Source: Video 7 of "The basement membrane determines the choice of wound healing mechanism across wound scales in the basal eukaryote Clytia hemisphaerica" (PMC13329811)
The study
The authors wound the single layer of large, flat epithelial cells (about 50 µm across) on top of the bell of live, transparent Clytia medusae, film wounds of different sizes and types, and use drugs to test what actin and myosin do in them.

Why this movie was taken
It is one of the drug tests on micro-wounds, small gaps made by pressing gently on the bell with a coverslip. They pass right through single cells (about 500–2500 µm²) or lie between neighbouring cells (about 100–900 µm²). The medusa was first kept for 20 min in cytochalasin B, an inhibitor of actin polymerization (1 µM in the methods; one figure legend says 1 mM). Single-panel, greyscale DIC view of live tissue, with no fluorescent marker. Frames are 5 s apart, 35 frames, so just under 3 min if none are omitted. No clock or scale bar is visible in the frames supplied; the exact delay after wounding is not given.

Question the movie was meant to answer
When actin polymerization is inhibited with this drug, what happens over time to the edges and size of micro-wounds within and between cells?

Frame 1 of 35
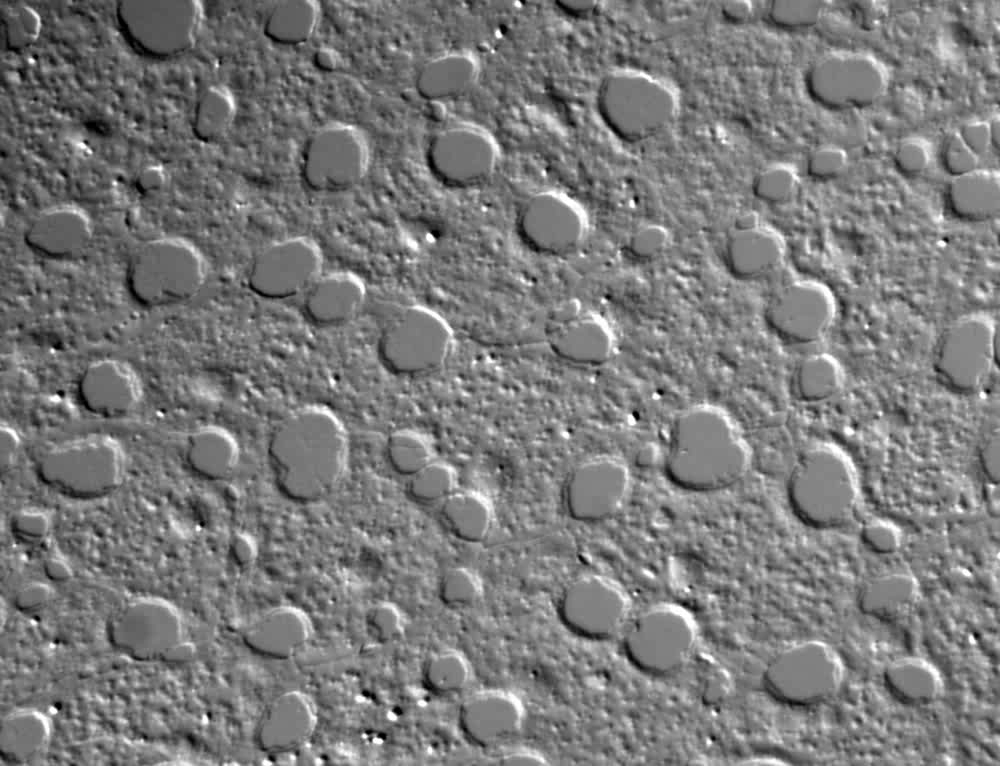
The exumbrellar epithelium of Clytia is one layer of large, thin cells spread over the transparent mesoglea, the jelly that gives the bell its bulk. Gentle compression has torn this sheet in dozens of places. The granular cytoplasm stops at distinct rims, and the smooth floors between them are probably exposed matrix. Several smaller gaps sit in rows along faint cell borders, and similar lines run up to a number of the larger, rounded holes too, so many of both sizes probably lie where neighbouring cells have separated. Even the largest are only about a third of a cell's width across, roughly 17 µm if cells here are about 50 µm, which is within the size range of gaps between cells. Which holes pass through single cells cannot be told from this frame.

In earlier work on larger wounds in this epithelium, edge cells spread lamellipodia across the matrix until opposing edges meet, and a myosin II-dependent contraction then gathers the new seam [PMC5735930]. Actin filaments growing at their barbed ends push such sheets forward, and cytochalasin B blocks that growth. The drug therefore asks whether the edges can still advance, and whether tension in the remaining actin and myosin pulls the gaps wider or draws them shut.

At this moment the gaps are open, with rounded or notched outlines and no obvious broad lamellipodia over their floors. Fine strands still cross a few, probably remnants of membrane or cell contacts. One frame cannot show whether the edges are advancing, stalled or retracting.

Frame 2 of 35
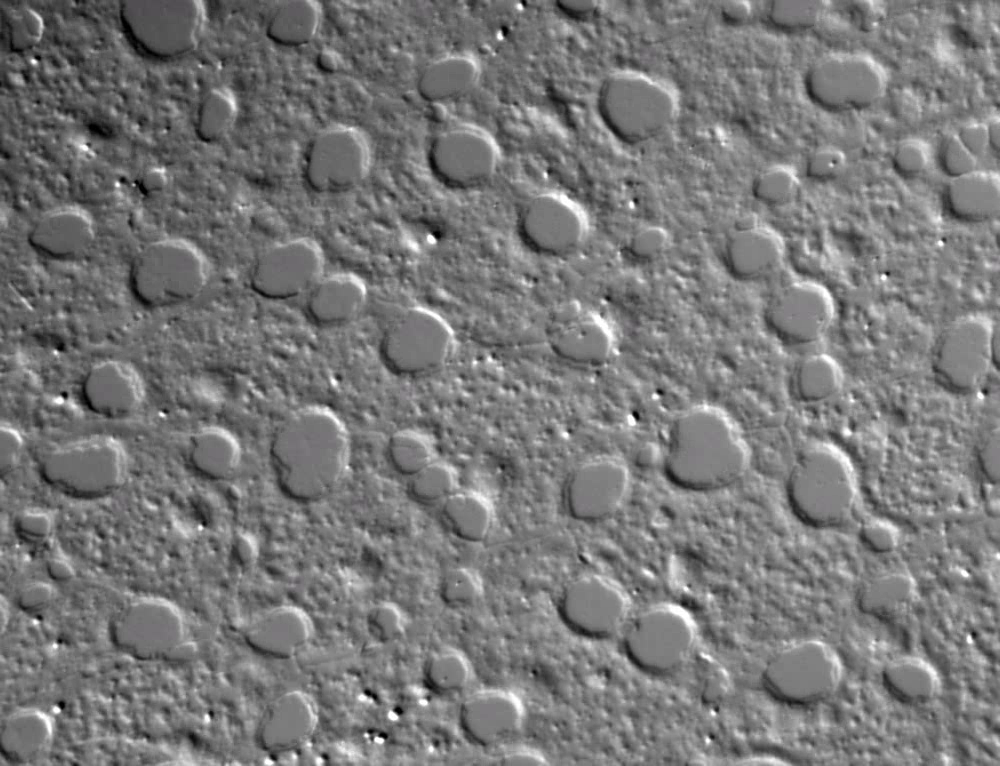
The cells keep their gaps open over these 5 s, and no wound springs wider. The exposed floor looks slightly smaller in total, by less than a tenth, mostly in the smallest gaps, but softer focus blurs the rims, so slow inward creep cannot yet be separated from loss of sharpness. The large holes and the gaps along cell borders keep their outlines, including their notches, and no broad lamellipodium appears over the exposed matrix. Gaps toward one side of the field shift slightly, but the surrounding cytoplasm moves with them, so this is the whole sheet shifting rather than cells crawling into the wounds. The strands spanning some gaps also persist.

Edges that cannot extend new actin filaments in cytochalasin B would look this still, but so would edges advancing slowly, and 5 s is too short to tell. The picture does argue against rapid recoil at this moment: any tension left in the sheet is probably balanced by adhesion to the matrix and by cell contacts, or has already been released before filming began.

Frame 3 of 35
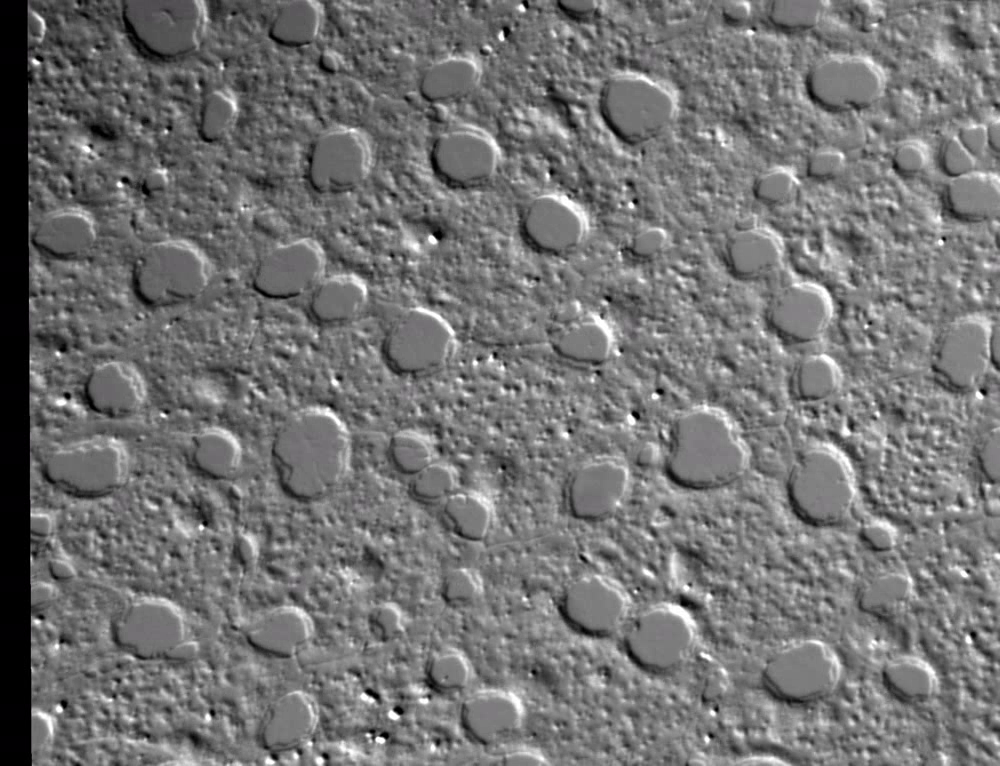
The cells are already drawing their wounds smaller, slowly enough to be easily missed. With focus sharp again, the exposed matrix is about a tenth less than at the start of filming 10 s ago, and the smallest gaps along and near cell borders show the loss best. No wound widens. No broad lamellipodium spreads over the floors, and notches in the large holes persist, as does the tapered end of a gap lying on a cell border. Paired contours along several rims look crisper; the return of focus sharpens them, but a narrow thin margin ahead of the thicker cytoplasm would look the same.

Gaps and surrounding cytoplasm also move together by slightly different amounts across the field, suggesting small passive deformation or tilt of the bell. The blank margin suggests that frames were realigned, so these shifts do not measure the tissue's full movement.

Cytochalasin B has therefore not frozen the edges, though 10 s cannot show whether protrusion, contraction or relaxation of the sheet moves them.

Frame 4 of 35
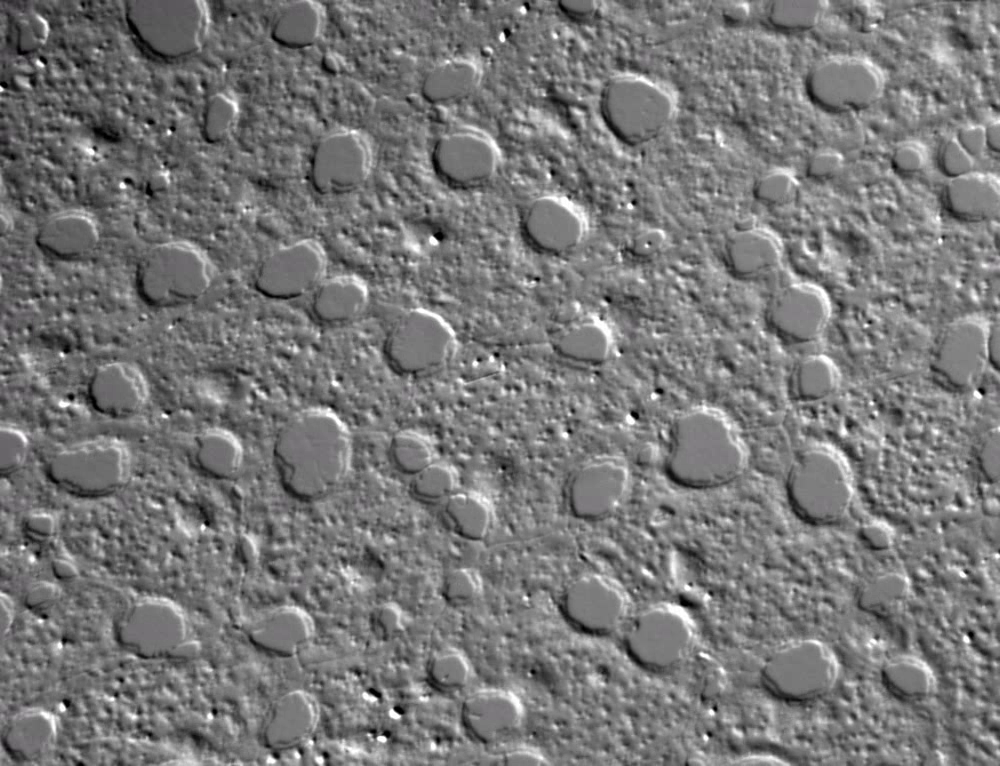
The epithelial cells have begun to close their wounds, about 15 s into filming and despite cytochalasin B. Nearly a fifth of the matrix exposed at the start is now covered: a few of the smallest gaps have lost their smooth floor or are down to slivers, and even the large holes are slightly narrower on all sides. Because each edge has moved only a short distance, the large holes keep their shapes, with scalloped rims and the deep notch in one of them. Such irregular outlines do not settle whether a thin sheet or pull along the rim is responsible. Doubled rims are visible round several gaps, with a narrow inner margin lying ahead of the thicker cytoplasm, but nothing as broad as a spreading lamellipodium.

One small gap now has a speck over its floor, probably a drifting particle, while the gap itself has become smaller like its neighbours. The wounds newly visible at one side came into view as the blank margin disappeared; they did not open during this interval.

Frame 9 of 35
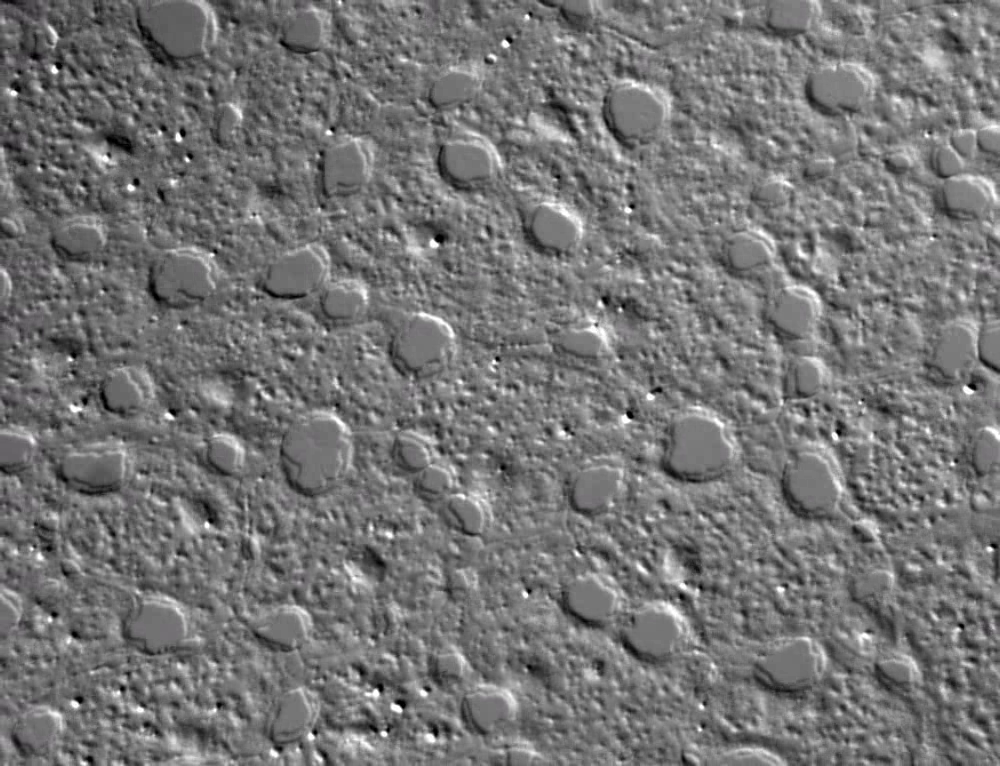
The epithelial cells keep closing their gaps in cytochalasin B, at much the same pace as before. Roughly half of the matrix exposed at the start is now covered. Many of the smallest wounds have lost their smooth floor, including several strung along cell borders; others are slivers, and the large holes have lost about a third of their area in these 25 s. Mid-sized and large gaps move their edges at the same speed, roughly 2–3 µm per minute if the cells are about 50 µm across, so small gaps simply run out of floor first. The small gap that had the speck over it is nearly closed as well.

Two movements add up. Around many holes a thin inner margin lies farther inside the thicker cytoplasmic rim, which favours a thin sheet spreading over the matrix, perhaps a narrow lamellipodium. At the same time the granular cytoplasm around the large holes shifts inward on all sides, by about half as much as the open edge, so the cell body is also being drawn or is relaxing into the gap. A focus change cannot readily explain either.

The drug therefore does not abolish early closure. Partly inhibited actin assembly, contraction of existing actin and myosin, or relaxation of the sheet could each contribute; DIC cannot tell them apart, nor show whether new contacts have sealed.

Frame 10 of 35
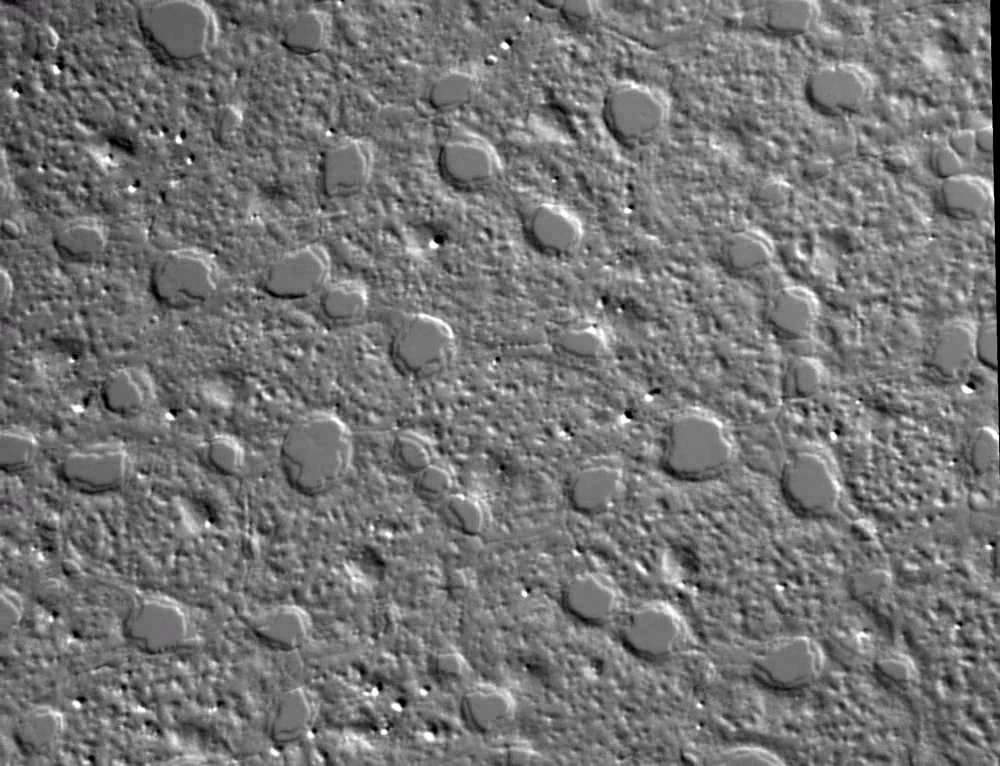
The cells keep closing their gaps in cytochalasin B, and the advance is still easiest to see in the smallest ones. Within 5 s, two small, nearly closed gaps near a cell border lose most of what remained of their smooth floors, and a few others shrink further. In one gap of the row along a border, the open floor narrows while the strip between its inner margin and the thicker rim widens on one side. Here a thin sheet is creeping over the matrix, unevenly around the edge, ahead of the thicker cytoplasm.

The large holes change little in proportion and keep their notches, as expected if edges advance by similar small distances whatever the gap size. Strands still separate the clustered gaps. Slight sideways movement near the blank margin is shared with the surrounding cytoplasm, so it is passive.

Residual actin assembly could drive the thin sheet, but inward movement of the surrounding cytoplasm, by contraction or relaxation, probably continues alongside it.

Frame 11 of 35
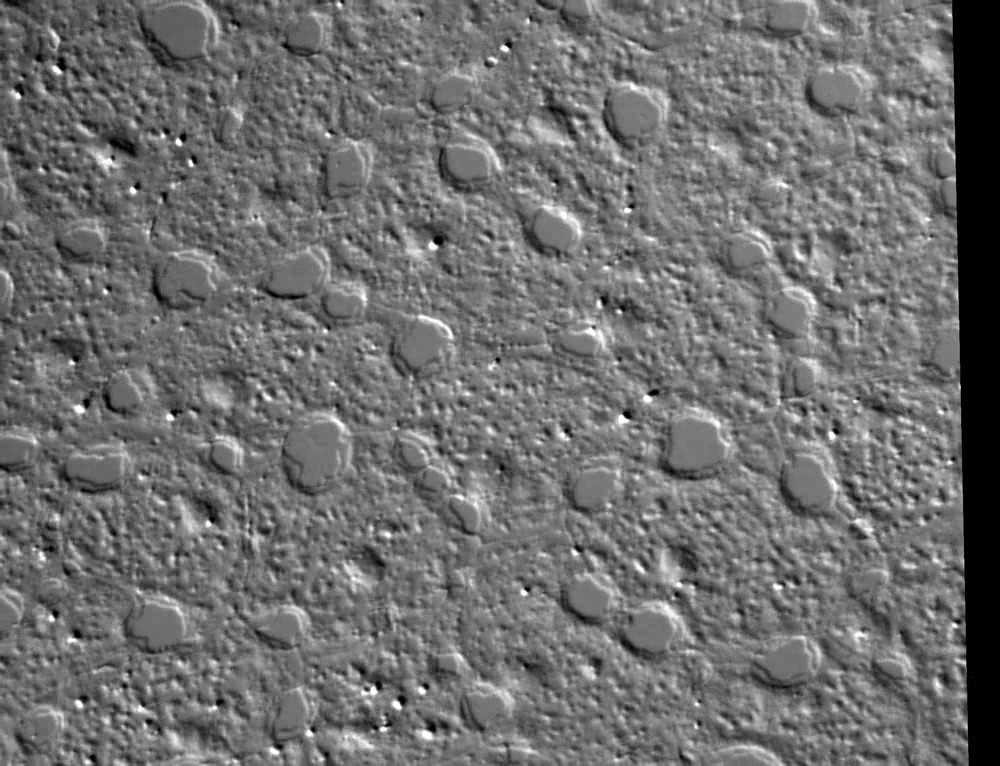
The cells go on covering the exposed matrix in cytochalasin B at an undiminished pace: about a tenth of the remaining open floor disappears in these 5 s. One nearly closed small gap loses more of its smooth floor, and in the border row the uppermost gap's open floor shrinks while its thicker cytoplasmic rim stays nearly in place. At this gap a thin sheet is clearly running ahead of the cell body. The large holes, several of them touching faint cell borders, each lose a narrow strip all round and remain open and notched, with no widening.

Such a steady, modest advance would fit actin assembly that is only partly stopped, pull from remaining actin and myosin, or both, and passive spreading remains possible. The wounds missing at the widened blank margin have left the view; they have not closed.

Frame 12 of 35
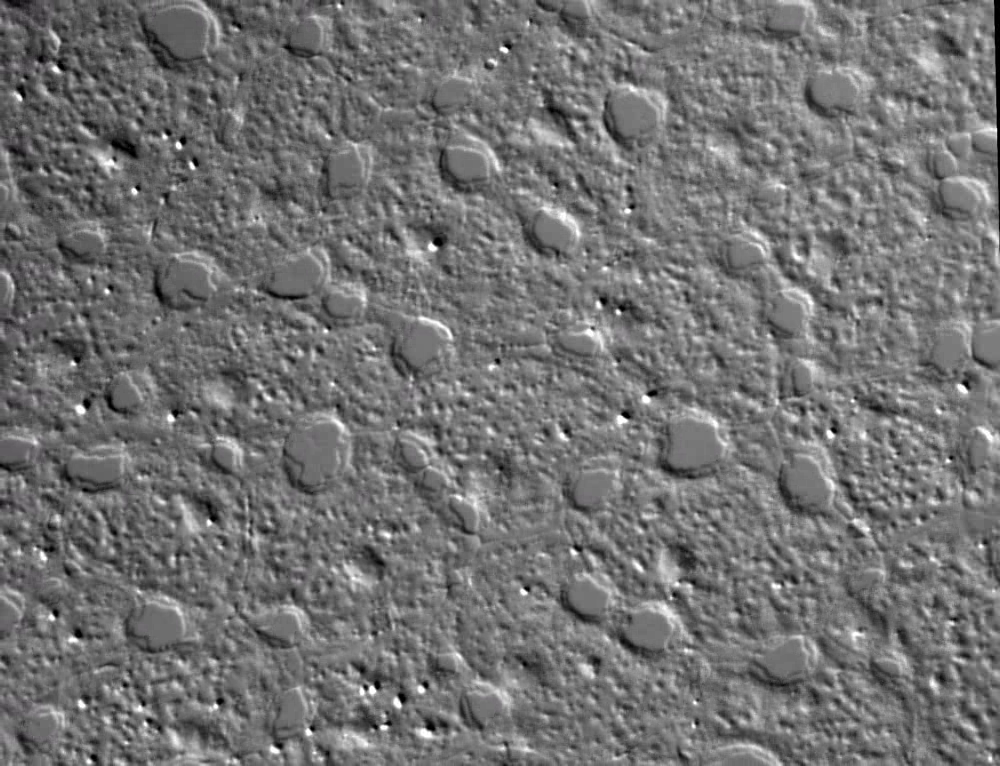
The epithelial cells keep gaining ground over these 5 s; the steps are small, but they add up. The open floor falls by about another tenth, a few small gaps drop to traces, and the large holes narrow by much the same short distance as in earlier steps. In the row along a cell border, a strip of thin material separates the thicker cytoplasmic rim from the shrinking floor, so the thin sheet is holding what it has covered and extending it. Nearly closed gaps stay closed down rather than springing open, and large holes keep their notches without widening, so retraction is not winning anywhere at these edges.

Wounds at the margin have returned to view, confirming that they had not closed. Among them, narrow bridges still separate clustered small gaps and a pair of larger holes. These bridges, probably remnants of cytoplasm or cell contacts, evidently withstand whatever tension remains in the drug-treated sheet.

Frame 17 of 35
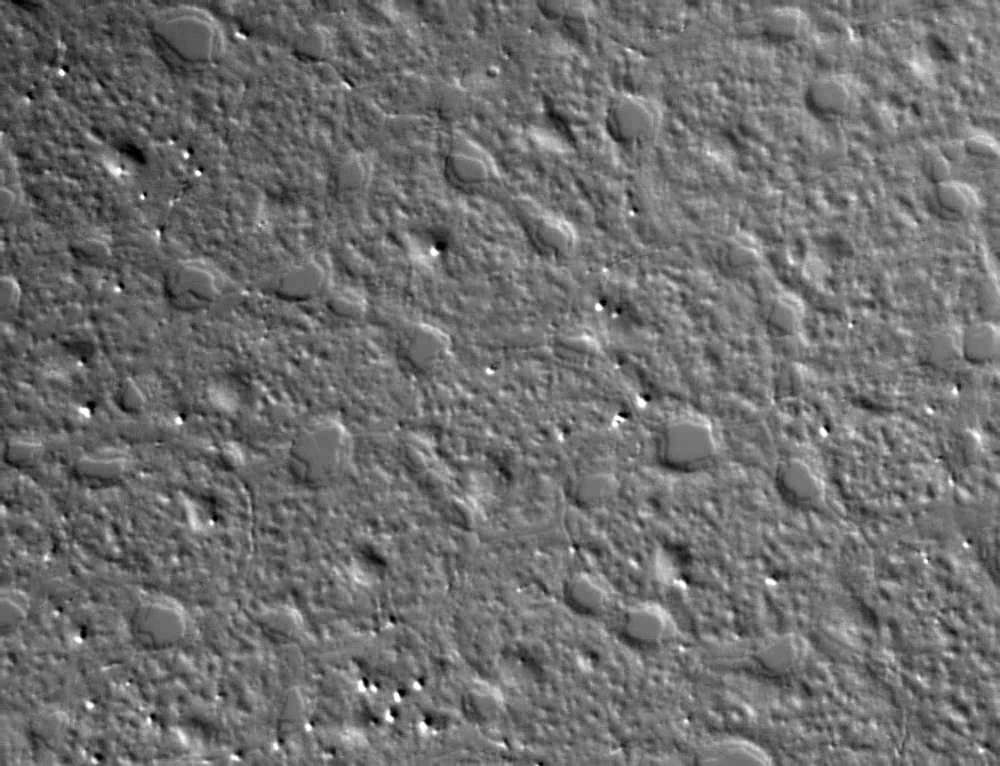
The cells continue steady closure over these 25 s, covering more than half of the floor that was left. Two or three gaps in the row along a cell border lose most of their open floor, a small gap elsewhere disappears, and several mid-sized ones shrink to slivers or small triangles. The advance is gradual, without the abrupt inward snap expected of a sudden contraction.

Large holes lose less of their width in proportion, but some change shape: one loses its notch and becomes a polygon with straighter sides, while others stay irregular. Sheets filling in concave stretches of edge could do this, and so could modest tension along the rim. The granular cytoplasm round the large holes keeps moving inward with the edge, so the rim itself is coming in. Faint older rims still lie outside several shrunken floors, so a thin sheet runs ahead of it there. Closure therefore looks like a mixture of thin-sheet spreading and inward movement of the cell body, with actin and myosin pull one candidate for the second. Rim contrast is softer, from focus, so complete sealing cannot be confirmed.

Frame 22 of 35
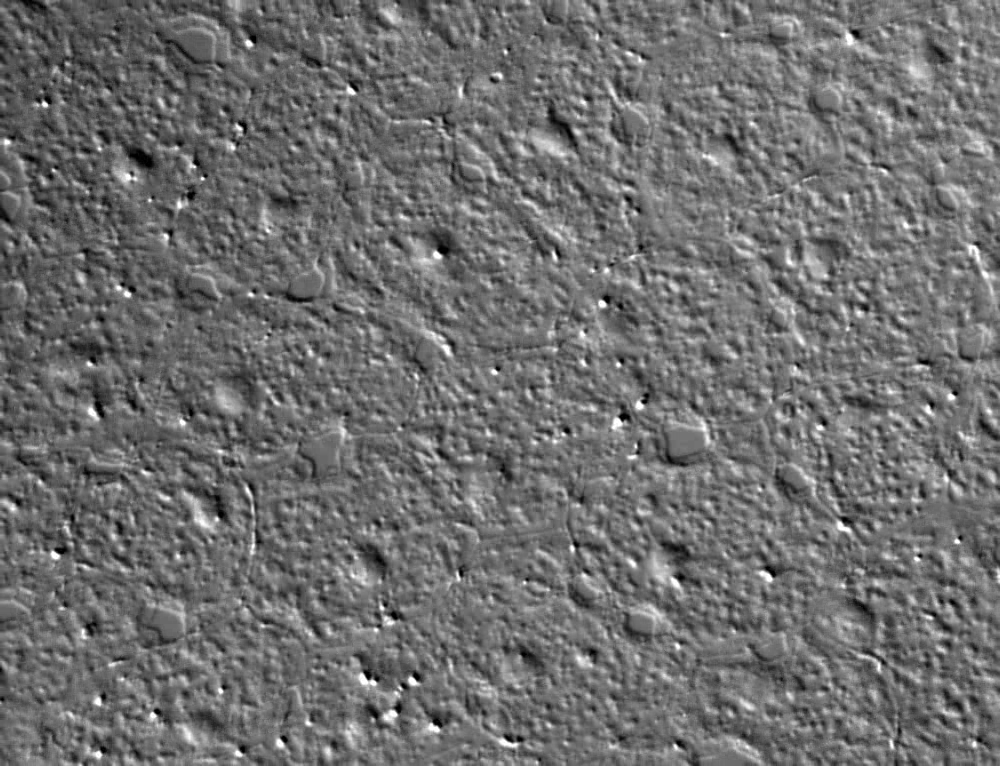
The cells close many more gaps over these 25 s, now including mid-sized ones. Several small gaps along cell borders disappear, and others that were broad windows are reduced to slivers or small ovals. The rims return abruptly to sharp focus, but the open floor shrinks steadily before and after that step, so I would not read it as a sudden contraction. Granular texture now covers several former gaps and their old outer rims have faded, so thicker cytoplasm follows the thin sheet inward.

The largest holes still lag. One has lobes of edge bulging into its floor between drawn-out corners, and another gap is bean-shaped. Lobes favour uneven local spreading, but corners and straight sides do not rule out contraction: in this study's animals on low latrunculin A, where closure is reported to be by contraction without lamellipodia, the shrinking gaps also turn angular. Fine radial creases at one newly closed site hint at local pulling or gathered membrane, a guess.

The drug at this exposure clearly does not stop closure. Residual actin assembly at the edge and pull from existing actin and myosin are both plausible drivers.

